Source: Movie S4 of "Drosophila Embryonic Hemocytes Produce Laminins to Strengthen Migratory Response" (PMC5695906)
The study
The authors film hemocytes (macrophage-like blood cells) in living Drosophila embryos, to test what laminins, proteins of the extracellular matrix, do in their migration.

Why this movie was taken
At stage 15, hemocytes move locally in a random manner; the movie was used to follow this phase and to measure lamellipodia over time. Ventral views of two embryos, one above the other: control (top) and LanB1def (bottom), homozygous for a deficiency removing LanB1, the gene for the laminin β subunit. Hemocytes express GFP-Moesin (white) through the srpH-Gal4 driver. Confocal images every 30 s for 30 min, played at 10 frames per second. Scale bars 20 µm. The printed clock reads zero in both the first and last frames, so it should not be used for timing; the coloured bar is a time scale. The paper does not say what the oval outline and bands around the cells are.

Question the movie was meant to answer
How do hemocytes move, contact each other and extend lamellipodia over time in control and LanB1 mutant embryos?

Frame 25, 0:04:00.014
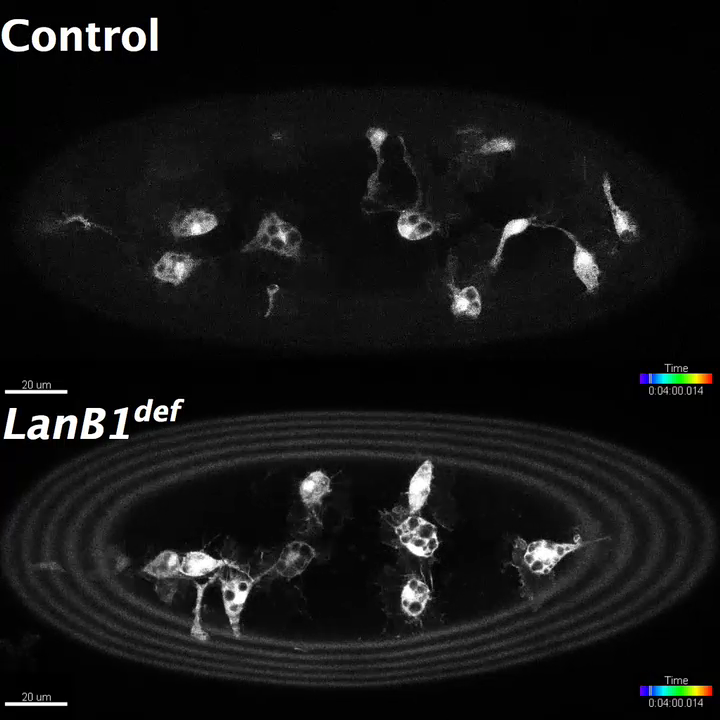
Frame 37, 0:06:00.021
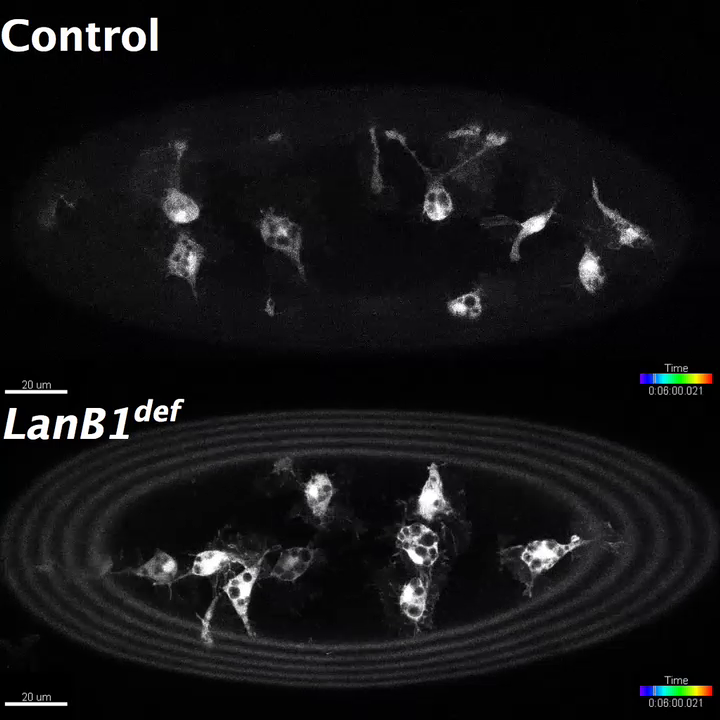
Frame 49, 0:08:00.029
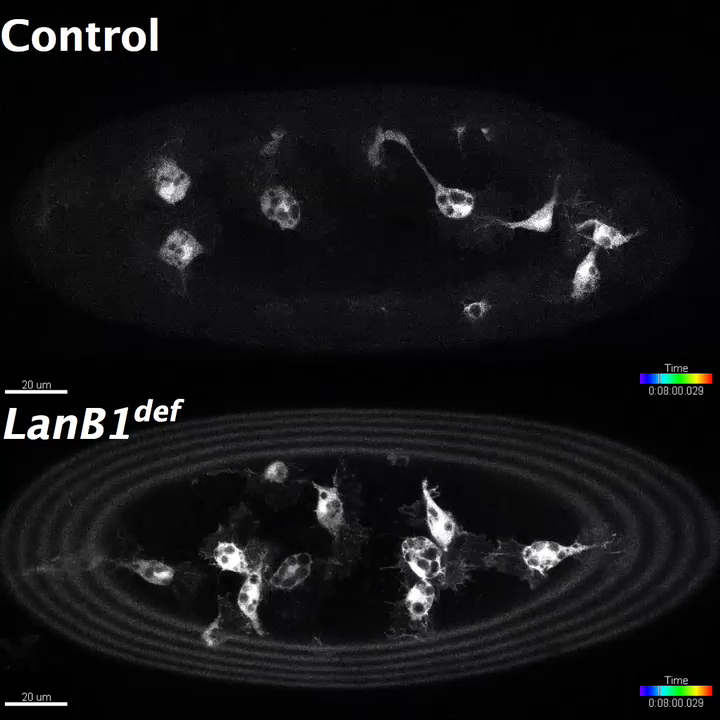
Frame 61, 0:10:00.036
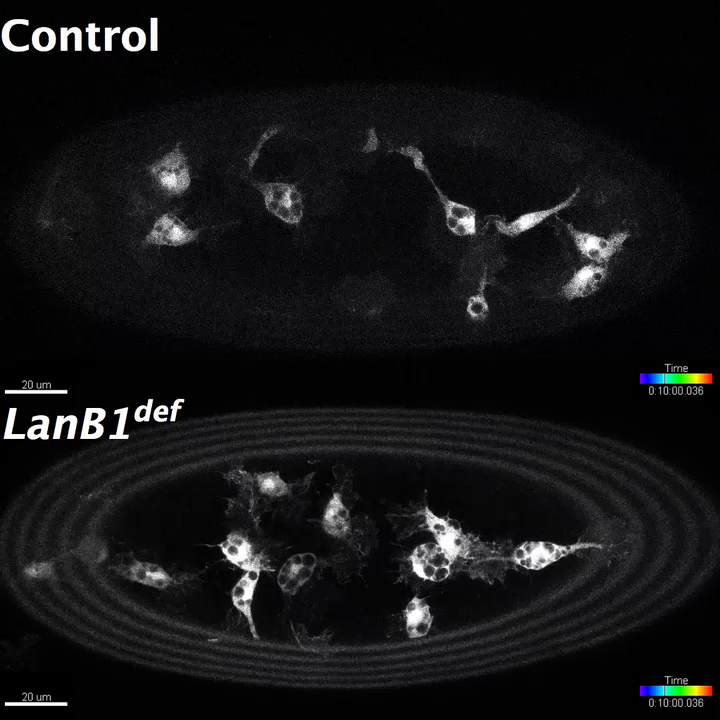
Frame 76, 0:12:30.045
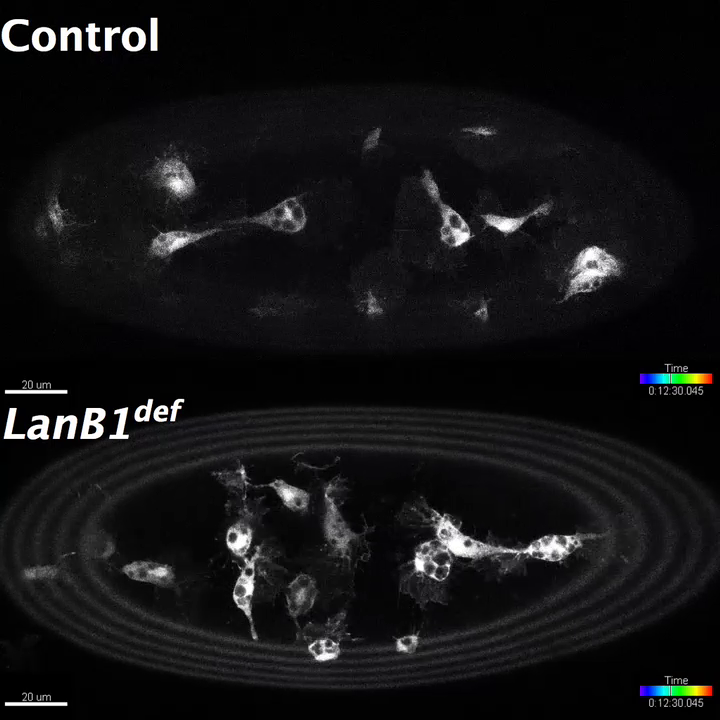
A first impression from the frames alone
A rear process stays at nearly the same spot for about 20 minutes without laminin. Seen: the cell draws out a tapered tail by about 4:00. In the sampled frames from about 7:30 to 26:30 its tip stays within several micrometres, while the body changes shape, loses and remakes its link to the upper core cell, joins the compact mass and separates again. The control processes followed in the notes usually shorten or let go within minutes. Inference: weak grip would predict easy slipping, so this looks more like failed release, or anchoring to something other than laminin (another matrix protein, a corpse or the epidermis). A stuck rear could also explain why this pair does not disperse. Caveat: the tip lies near the embryo's outline, so the fixed end may only be where the process dives out of the imaged depth.

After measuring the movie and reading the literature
A long-lived blood-cell tail near the imaging edge
One blood cell in one laminin-lacking fly embryo kept a thin tail for about 26 minutes, but its tip swung sideways, crept outward in step with a slow focus shift and finally let go, so the movie does not show that the cell was stuck.

The test that would settle this, following the tip through depth, cannot be run: only projections are published. What follows rests on one tail in one cell of one embryo.

In the LanB1 embryo a vacuole-filled hemocyte draws a thin process toward the side at about 1.5 min and keeps it, at every 30 s step, until about 27.5 min. It is not permanent. By 29.5 min it is a stub, and the body moves off. So the long life is real, and release did happen.

The fixed tip is only partly real. For ten minutes (10-20.5 min) it holds within about 1 µm (SD), but over 4-27 min it ranges 8 µm along the edge. Its path is 21 µm against 34 µm for the body. Tip and body move oppositely along the edge (r = -0.35 to -0.75), which a pivoting cell would give and which counts for some attachment.

The tip also creeps outward with the concentric bands, 0.49 against 0.48 px/min, while the body does not. The bands expand on both sides, as a shift in depth would produce. A process leaving a thin stack should behave so. But the match is between two steady trends, cell bodies are visible 3-5 µm farther out, and the tip is sometimes a bright knob. Truncation is likely, not shown.

Hemocytes reach this edge at repeated sites: 33 µm apart in the control, and facing one another across the mutant (r = 0.73), where periodicity itself is weak. The tail lies at one such site. Of thin objects at the edge, 1 of 4 in the mutant and 0 of 3 in the control lasted over 10 min; the one is this tail. Of objects of any width, the control holds sites for up to 16-18 min, and at stricter thresholds longer than the tail. This is too few to claim an effect of laminin.

The source paper prints stills matching this cell, tail included, for longer contacts, without comment on the tail (Fig S3I). It reports slower movement and incomplete separation of nerve cord and epidermis, so slow or trapped processes would be unsurprising. Hemocyte tails that truly fail to retract are known after Tre1 loss or active Rho1 in pupal wings.

I conclude: one long-lived process, seen; its anchor and cause, untested; failed release, not supported. An ordinary process passing a preferred edge site and partly out of view is the likeliest reading, at about one in two.

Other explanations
R1. Failed release or laminin-independent anchoring (collagen IV, corpse, epidermis), about 20%. For: longest thin edge run, 1 of 4 mutant against 0 of 3 control above 10 min; still within about 1 µm for 10 min; knob; tip x independent of body x. Against: 8 µm swing along the edge, outward creep with the bands, release by 29.5 min. n = 1. No matrix or adhesion marker, no cutting test: cannot be run here.

R2. Trapping where epidermis and nerve cord failed to separate, about 15%. For: restricted dye spread in LanB1 embryos (Fig S2 text). Against: edge sites also exist in control; epidermis is not labelled, so untested in this cell.

R3. Generally slower turnover of processes without laminin, about 10%. For: slower cells, longer contacts (7.6 vs 4.9 min). Against: 3 of 4 thin mutant runs last only 5-8 min. Tail lifetimes were not measured over several embryos.

R4. Successive tails from different cells, splice or sideways drift, about 5%. The same vacuolated body carries the tail at each 30 s step, including 19-21.5 min, and bands expand symmetrically; regrowth by the same cell between steps remains possible.

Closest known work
Nearest: PMC6122984 (opened at passages). Hemocytes with tre1-RNAi or active Rho1 elongate and fail to retract vessel-bound tails in pupal wings. Same: a hemocyte tail that stays behind. Differs: vessel exit, pupa, other genes, true failure shown. Left as new: one 26 min process in a LanB1 embryo, which did release.
PMC13694715 (opened at passages): Tre1/GPR84 and Rho release uropod integrin adhesion. Same kind of defect; other setting.
PMC5714436 (opened at passages): collagen IV under hemocytes and in segmentally spaced channels of the nerve cord; gives segmental anatomy and a possible other matrix, no tail lifetimes in passages read.
PMC3744071 (opened at passages): talin or kindlin loss slows hemocytes; no tail persistence in passages read.
PMC11802916 (opened at passages): Moesin and the hemocyte cortex; no tail lifetimes in passages read.
PMC5695906: source paper; still of a matching cell.

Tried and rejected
Fixed thresholds lost the tip at the bands; replaced by ridge-following with eye check. The edge-dwell measurement finds the known tail, but ranking depends on threshold: tail 21 / 14 / 12.5 min at low / middle / high threshold, longest control run of any width 18 / 17.5 / 16.5 min. Control runs include bodies and successive cells. The mutant contour was widened with time and the control contour was not, so the comparison is uneven. Edge kymographs in S13 and S8 were too crowded to count. Absolute stack depth was not measurable without a z-step. The earlier label 'artefact' was dropped because truncation is not proven. Searches on lateral hemocyte routes gave nothing useful.

